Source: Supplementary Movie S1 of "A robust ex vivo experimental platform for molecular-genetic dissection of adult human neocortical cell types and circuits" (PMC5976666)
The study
The authors keep slices of living adult human brain, removed during neurosurgery, in acute preparations or in culture, record from their neurons, and test whether HSV-1 viral vectors can deliver genetically encoded probes to them.

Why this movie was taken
It tests a calcium sensor in cultured hippocampal slices from a temporal lobe epilepsy patient, 4 days after slicing and infection with HSV-hEF1α-GCaMP6s-P2A-nls-dTomato. The field shows the dentate gyrus granule cell layer. Red is dTomato, constitutively expressed in the nuclei of infected neurons; green is cytoplasmic GCaMP6s, which brightens when calcium rises. It is a single-panel, live, dual-colour spinning disc confocal recording. A baseline period is followed by two successive bath applications of carbachol (100 µM-range dose; a cholinergic agonist), with subtitles marking the periods. Playback is 3x faster than real time; the frame interval and a scale for the movie are not stated.

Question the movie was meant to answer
Does GCaMP6s fluorescence in the infected cells change during baseline or with carbachol, and if so in which cells, when and how strongly?

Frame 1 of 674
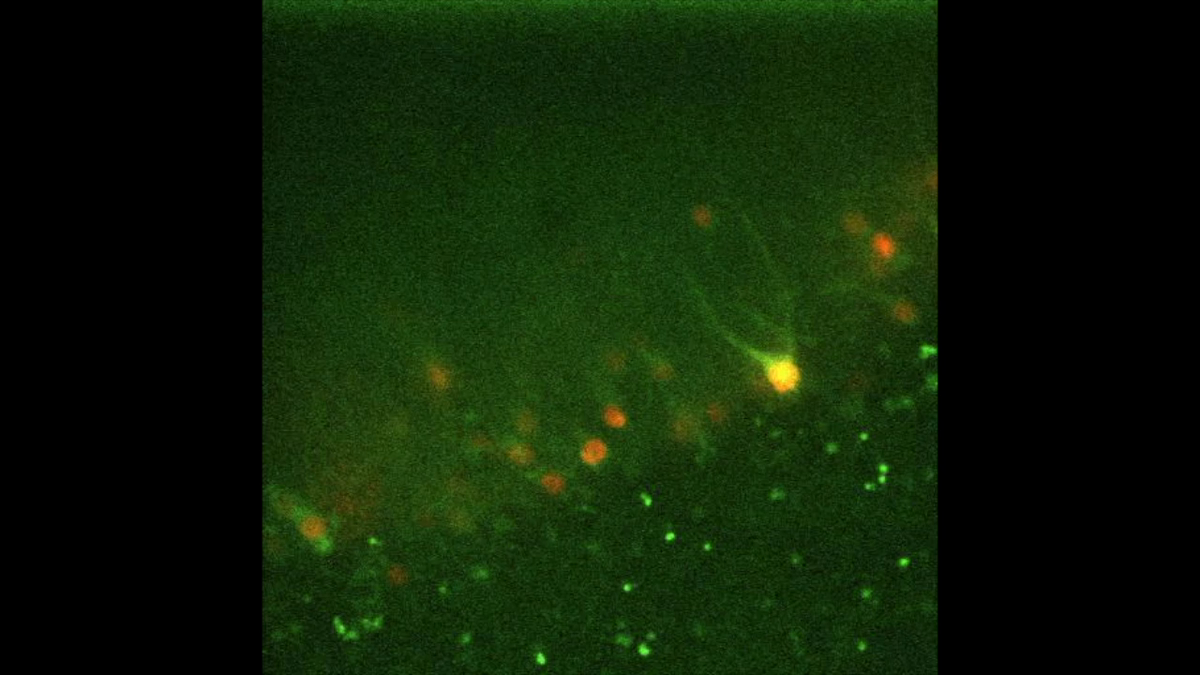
Dentate granule neurons form the gateway into the hippocampus: their dendrites collect entorhinal input in the molecular layer, and their mossy-fibre axons leave through the hilus toward CA3. They normally fire sparsely, restrained by a negative resting potential and strong inhibition, though epilepsy can weaken that restraint. Septal cholinergic axons modulate them in vivo, but slicing severs those axons from their cell bodies, so carbachol stands in for the missing transmitter. In other preparations, muscarinic M1-type receptors acting through Gq release calcium from IP3-sensitive stores and close M-type potassium channels, promoting firing and calcium entry. GCaMP6s would report either route, with slow decay that blurs individual spikes.

Here, dTomato nuclei lie in an oblique band, marking a scattered infected subset of the granule layer. Most have little GCaMP6s signal around them, consistent with low resting calcium, low sensor expression or both. One neuron stands out, its soma bright and its dendrites fanning to one side, probably into the molecular layer; a cell at the opposite end of the band shows dimmer cytoplasm. Its brightness could mean elevated calcium or simply abundant sensor, which one frame cannot separate. The nucleus-free puncta on the presumed hilar side are probably lipofuscin or debris, common in adult human tissue.

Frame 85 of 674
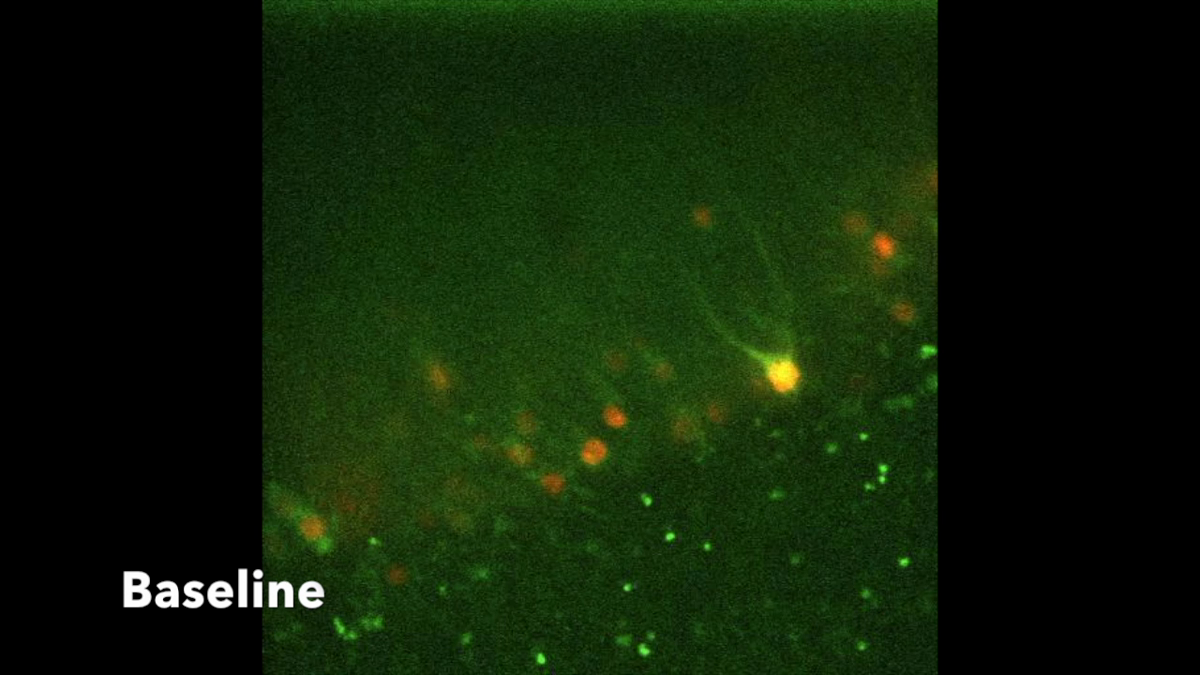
The granule neurons stay mostly quiet through this first part of the baseline: no cell with a sharp dTomato nucleus shows a clear calcium transient. The tissue is not silent, though. Three faint, blurred spots on the molecular-layer side or near the far end brighten one at a time, near frames 25, 53 and 65, each rising about ten times the local noise and gone within roughly ten frames. They are probably out-of-focus granule neurons or dendrites firing briefly, too deep to show a nucleus. The slow sensor should hold a burst's signal long enough to be seen, so sustained or repeated bursting in the brighter cells would probably show; isolated spikes could still be missed. The slice comes from epileptic tissue, but this sampled subset shows no synchronous discharge.

The bright neuron holds a constant level in soma and dendrites, so it is not caught in a passing transient; abundant sensor or chronically raised calcium both remain possible. Its GCaMP6s signal overlaps the dTomato nucleus, whereas the dimmer cell at the far end of the band keeps a clearer nucleus flanked by sensor-filled cytoplasm. In other preparations nuclear filling accompanies heavy expression and later loss of responsiveness (PMC9699699), though out-of-focus cytoplasm could mimic it here. The hilar-side puncta are equally steady, which fits autofluorescence.

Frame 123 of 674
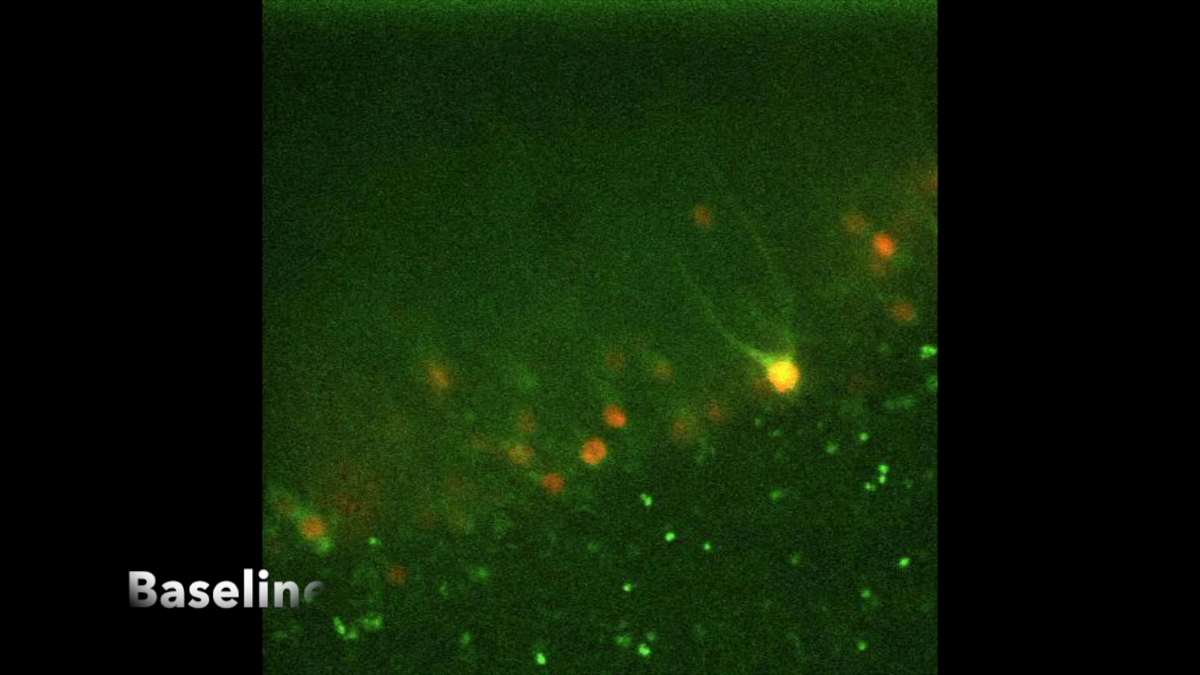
One granule-layer neuron fires a clear spontaneous calcium transient before carbachol is announced. A dim infected cell on the hilar side of the bright neuron, with barely visible GCaMP6s, fills its soma with signal near frame 107, peaks by 109, and is back at baseline by 119, just before the label begins to disappear. The fast rise and slower fall, losing half its height in about six frames, suggest a brief spike burst opening voltage-gated calcium channels, after which buffers and pumps clear the load while calcium leaves the sensor; release from internal stores is a less likely alternative.

This cell's faint resting signal therefore reflects low calcium around a working sensor, so other dim cells may also be responsive. A blurred spot on the molecular-layer side of mid-band flashes weakly as this transient ends, but no infected neighbour rises with it, so this looks like sparse, cell-autonomous or synaptically driven firing rather than epileptiform discharge. The bright neuron and the far-end cell show no transient. Any carbachol effect must now be judged against occasional spontaneous events.

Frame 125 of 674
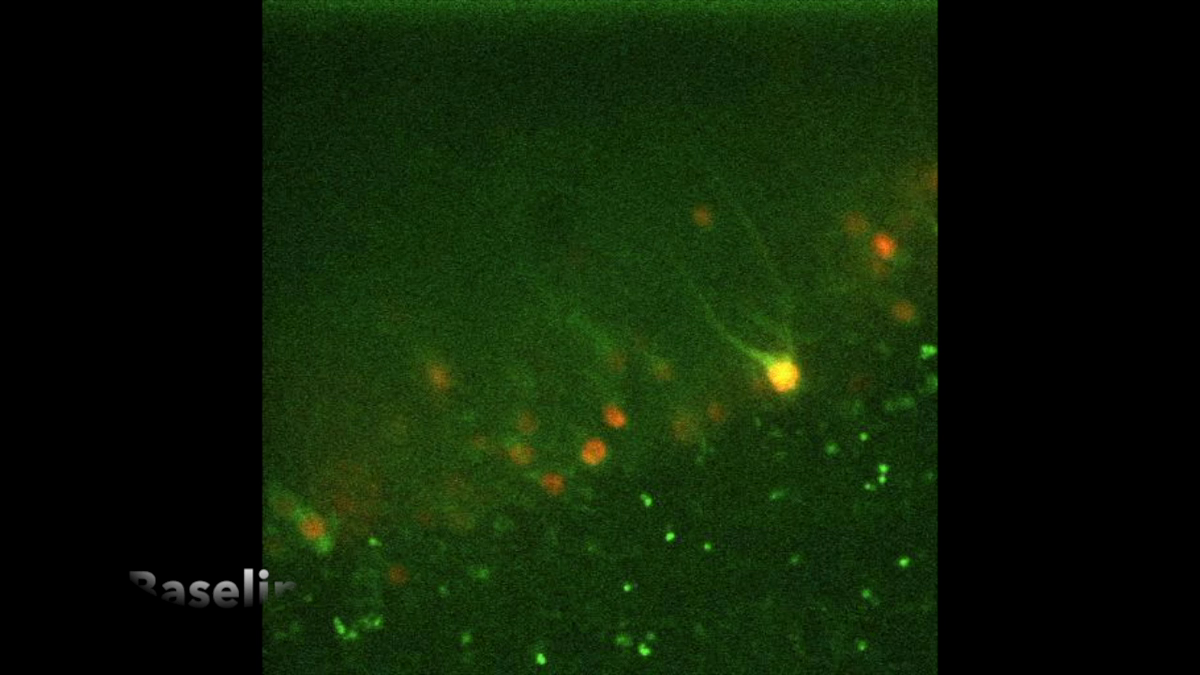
A granule-cell process lights up as the baseline label fades. In the middle of the band, a soft streak of GCaMP6s appears on the molecular-layer side of a dim nucleus, about ten times the local noise and absent in the previous frame. It is probably an out-of-focus granule-cell dendrite, filled by synaptic input or by spikes spreading back from a soma outside the focal plane. The tissue does not move as it appears, so a focal shift or a cut in the recording is unlikely.

The far-end cell does not join in: its GCaMP6s rim stays within its usual noise, as do the bright soma, the other nuclei and the hilar puncta. With no carbachol label yet, this second kind of baseline event is best read as spontaneous. It is weaker than the somatic transient just before it, and it again involves one process alone rather than the layer.

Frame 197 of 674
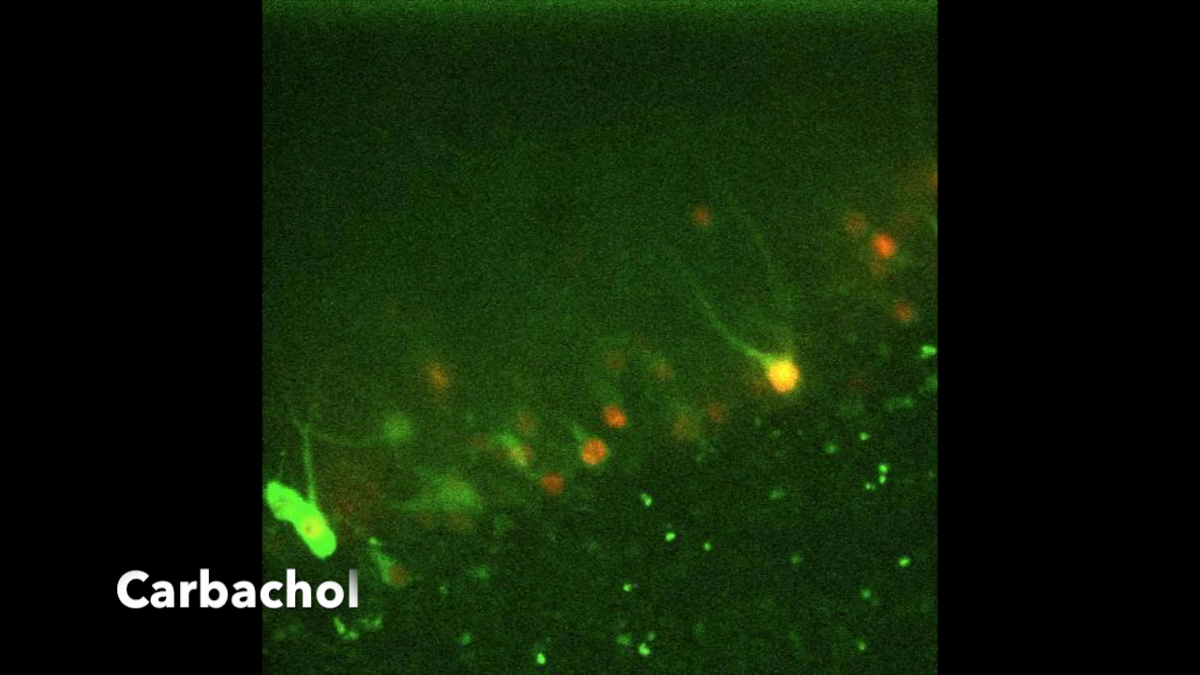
Carbachol's label has been fully up for some fifteen frames, and several granule-layer neurons now raise their calcium almost together. During the rest of the baseline only one faint soma and process beyond the bright neuron flickered, near frame 151. After the label begins to appear at frame 173 the cells stay at rest for about twenty frames. Two blurred, out-of-focus cells between the far end and mid-band and a hilar-side neighbour then begin to brighten at 193, and by the current frame, one camera image later, the far-end cell and its adjoining neighbour fire most strongly: GCaMP6s fills both somata and reveals a branching process toward the molecular layer. A few mid-band cells start to rise too. The dTomato nuclei of silent cells and the hilar puncta hold steady, which argues against a focal shift.

So abrupt a rise suggests that muscarinic depolarization pushed cells past spike threshold, opening voltage-gated calcium channels; store release may contribute. Shared drug arrival or synaptic recruitment could explain the clustering, and one event cannot exclude spontaneous network activity. The originally bright neuron does not brighten, although its signal is mostly below the display ceiling and a surge would show. The earlier mid-band streak vanished before carbachol and the far-end rim never changed, so neither marked the start of this response.

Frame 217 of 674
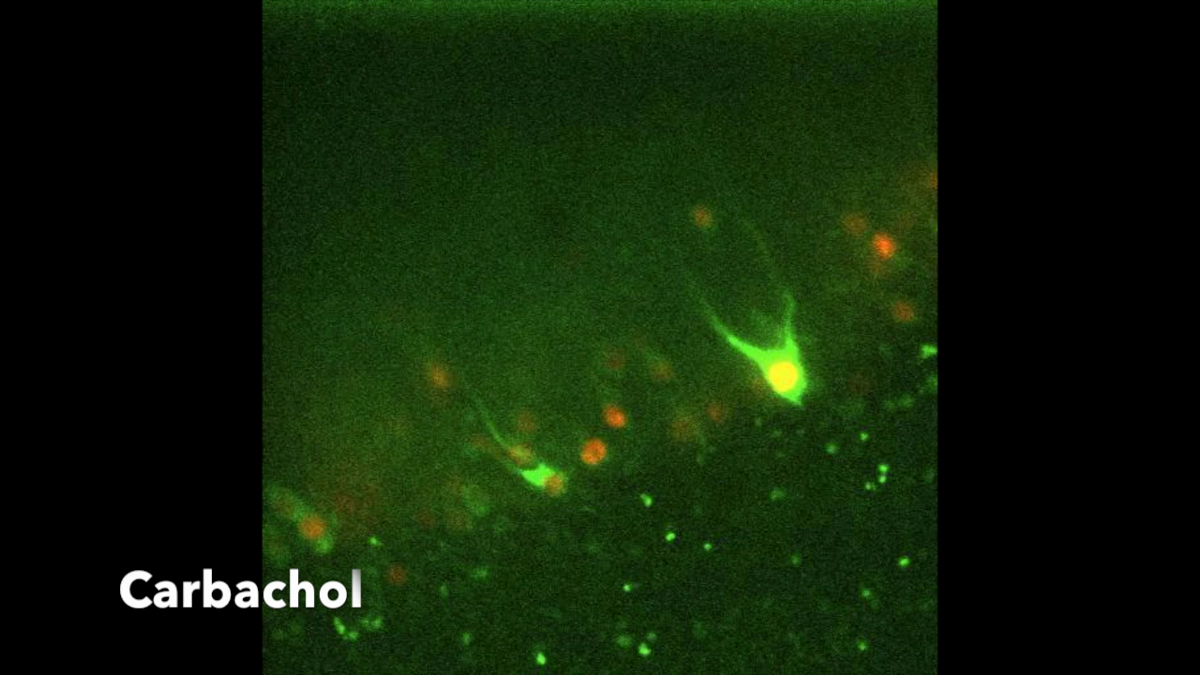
Carbachol's response now passes from cell to cell as brief bursts instead of holding the granule layer at raised calcium. Within one camera image of the far-end pair, mid-band neurons light up: one of the most strongly dTomato-positive cells fills its soma and dendrite, and the other follows one image later. A cell beside the bright neuron fires next, near frame 205, then a molecular-layer-side cell and a third cell at the far end. Finally the bright neuron and a mid-band cell with a long dendrite fire by the current frame. At least eighteen cells take part within about twenty-four frames, and each loses half its signal in about six, so the far-end pair is already near baseline.

The start times follow position along the band closely, from the far end toward the bright neuron, but the third far-end cell and the last mid-band cell jump back, so a simple wave of drug arrival is not enough. Probably tonic muscarinic depolarization brings cells near threshold, and drug arrival, synaptic recruitment or both set the order. Spike afterhyperpolarization or inhibition could end each burst while pumps clear calcium.

The bright neuron surges in soma and proximal dendrites, so it is simply late rather than unresponsive; its soma now reaches the display ceiling, which hides the true peak. Several nuclei beyond it still show no clear response.

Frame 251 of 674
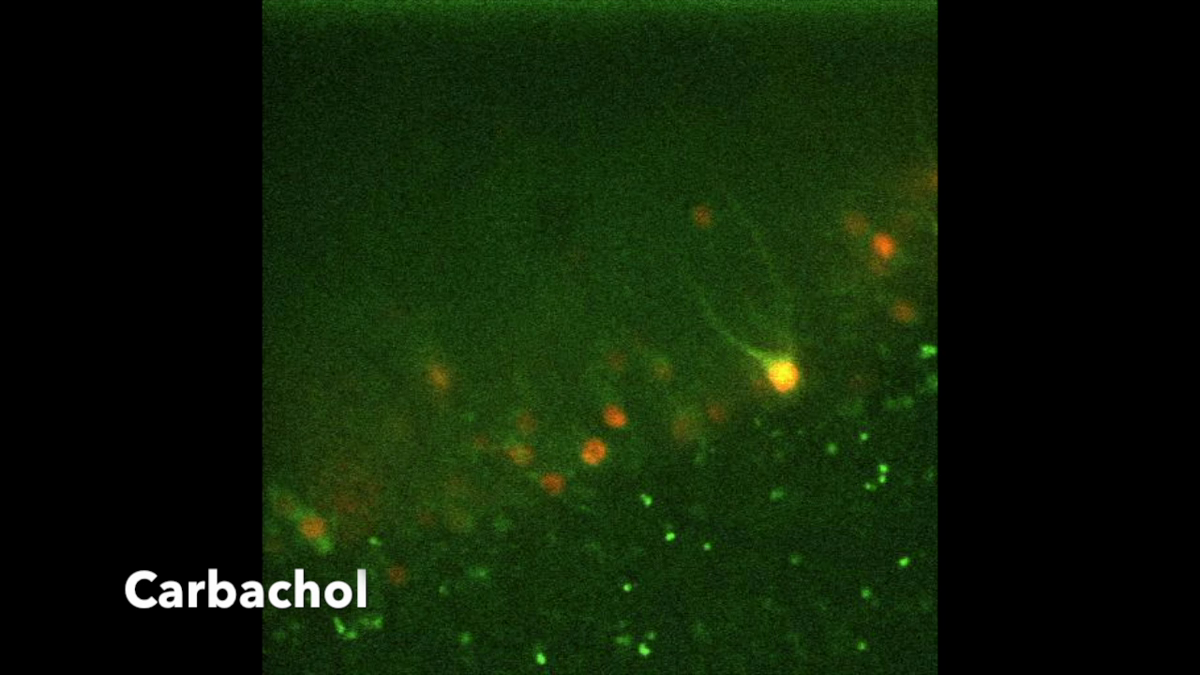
The granule neurons fall quiet again although the carbachol label stays up, so this response is a volley of bursts, not a sustained calcium rise. The mid-band neuron loses most of its GCaMP6s signal within about eleven frames, leaving its nucleus almost bare. The bright neuron drops quickly, then levels off, with its cytoplasm fading around the nucleus and its dendrites thinning. Probably spiking stops, calcium channels close, and pumps and exchangers clear the load; the sensor's own unbinding also sets the pace.

No clear new transient follows. If carbachol is still present, afterhyperpolarization, recruited inhibition, muscarinic suppression of glutamate release or receptor desensitization could end the firing. Depolarization block is less likely, since calcium might then stay raised.

The bright neuron's return to a steady signal, alongside strong dTomato, favours abundant sensor as the main source of its resting brightness. The far-end cell likewise keeps only a modest rim.

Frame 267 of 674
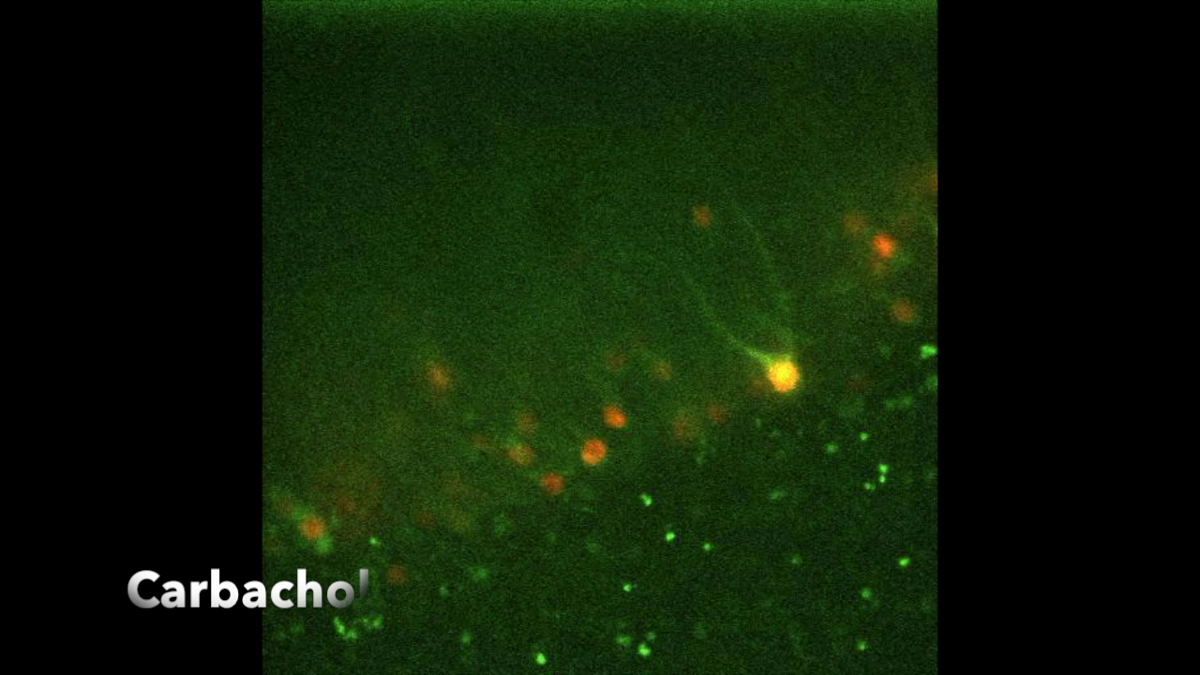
The granule neurons stay quiet through this interval: no infected soma or dendrite shows a GCaMP6s change larger than the noise. The far-end pair keeps its modest cytoplasmic rim around sensor-poor nuclei, the mid-band cells remain almost bare dTomato nuclei, and the bright neuron holds its soma and dendrites at a steady level.

The volley has therefore given way to a stable pause, with no lasting plateau. The cells that fired have cleared their calcium load, so their pumps and exchangers evidently still work after four days in culture, and there is no sign of calcium overload. This further weakens depolarization block as the explanation. It does not separate receptor desensitization, recruited inhibition and drug dilution, and silent spiking below the sensor's detection limit remains possible.

The carbachol label is starting to fade, but that need not mark washout. Whether these cells can respond again will depend on the second application.

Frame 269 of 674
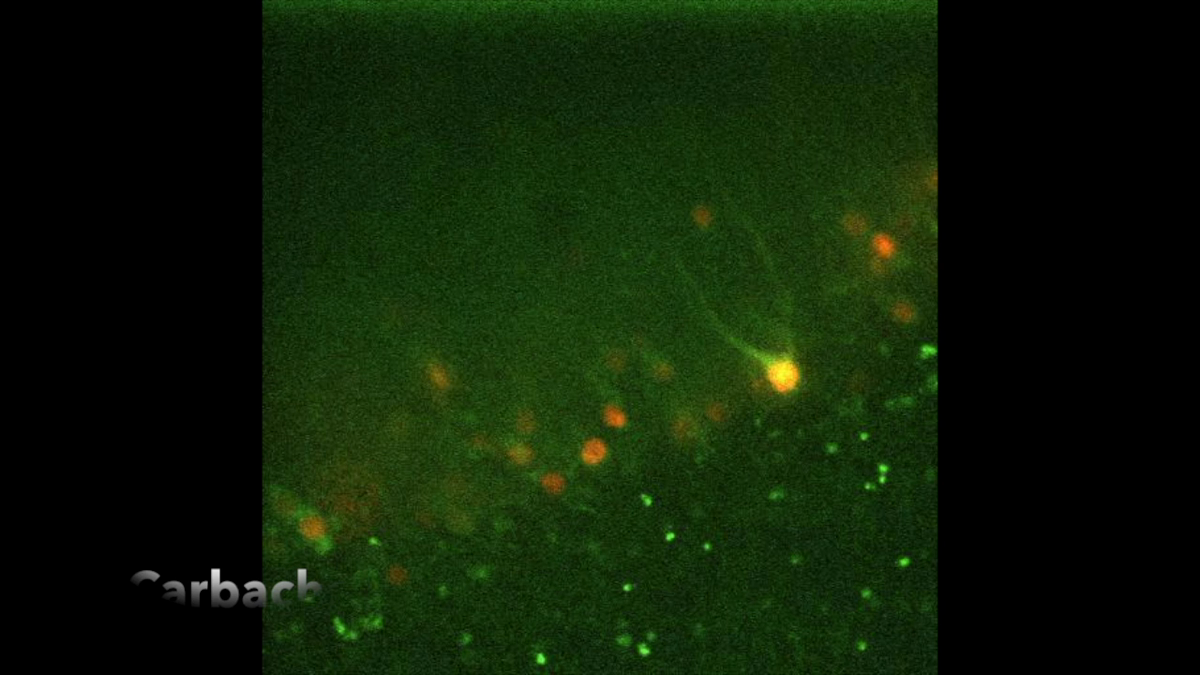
The granule neurons show no new calcium event over these two frames. The far-end pair keeps the same modest GCaMP6s rim, the mid-band nuclei stay almost bare, and the bright neuron holds its soma signal; its finest dendrites look marginally fainter, but by no more than the noise. Only the carbachol label is disappearing.

So short an interval says little by itself, since it is probably comparable to or shorter than the decay of one GCaMP6s transient. It does show that the cells sit at a quiet resting level as the first labelled period closes, which gives a usable starting point for the second application. The fading label says nothing about how much drug remains on the receptors, so the cause of the pause stays open.

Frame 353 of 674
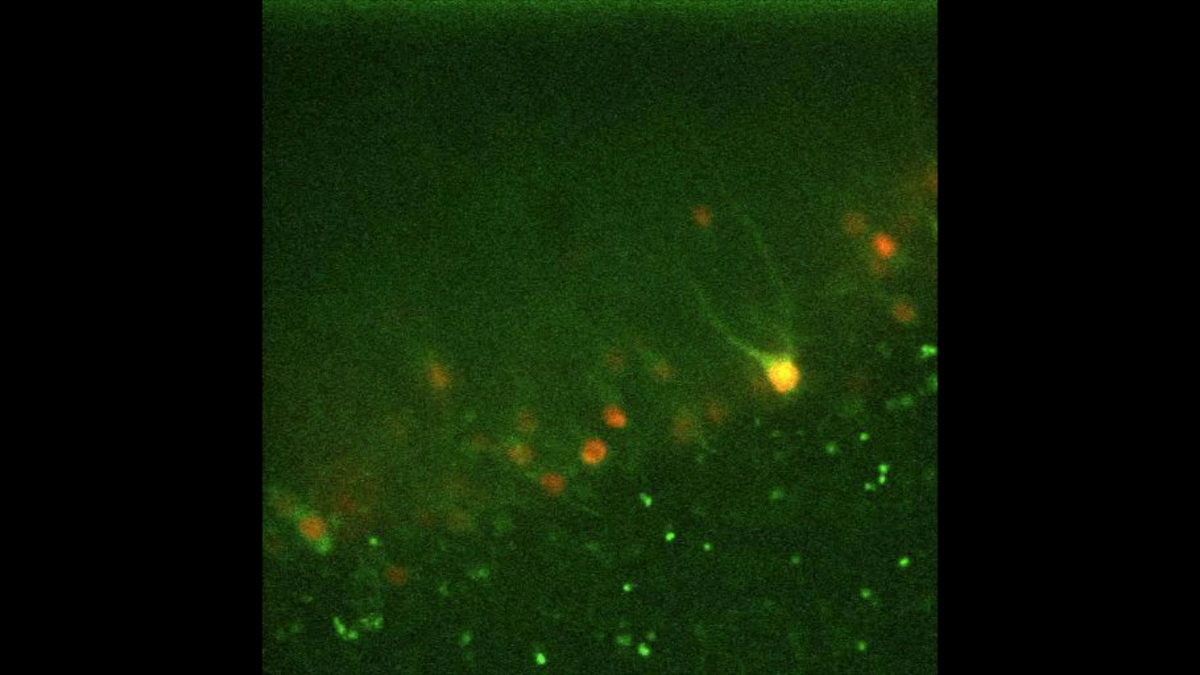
The granule layer is nearly silent after the carbachol label disappears, but one neuron beyond the bright neuron fires a strong isolated burst midway, near frame 317. GCaMP6s fills its soma, which lies just to the hilar side of two dTomato nuclei, and a short process toward the molecular layer; it rises within about two camera images and is back at rest by 325. No neighbour follows. With no label showing, this is probably spontaneous firing like the baseline transient, although residual carbachol could have helped. It also shows that cells beyond the bright neuron, silent in the first volley, can fire.

The far-end pair keeps its modest GCaMP6s rim around sensor-poor nuclei, the mid-band cells stay nearly bare dTomato nuclei, and the bright neuron's soma and dendrites hold level. This pause now lasts longer than the volley itself, so the first exposure left no self-sustaining or epileptiform activity among the infected cells. The steady resting signal also suggests that calcium extrusion still balances entry, and that neither sensor bleaching nor cell loss is appreciable. Receptor desensitization, drug dilution and recruited inhibition all still fit the end of the volley. A strong response to the second application would argue against lasting desensitization.

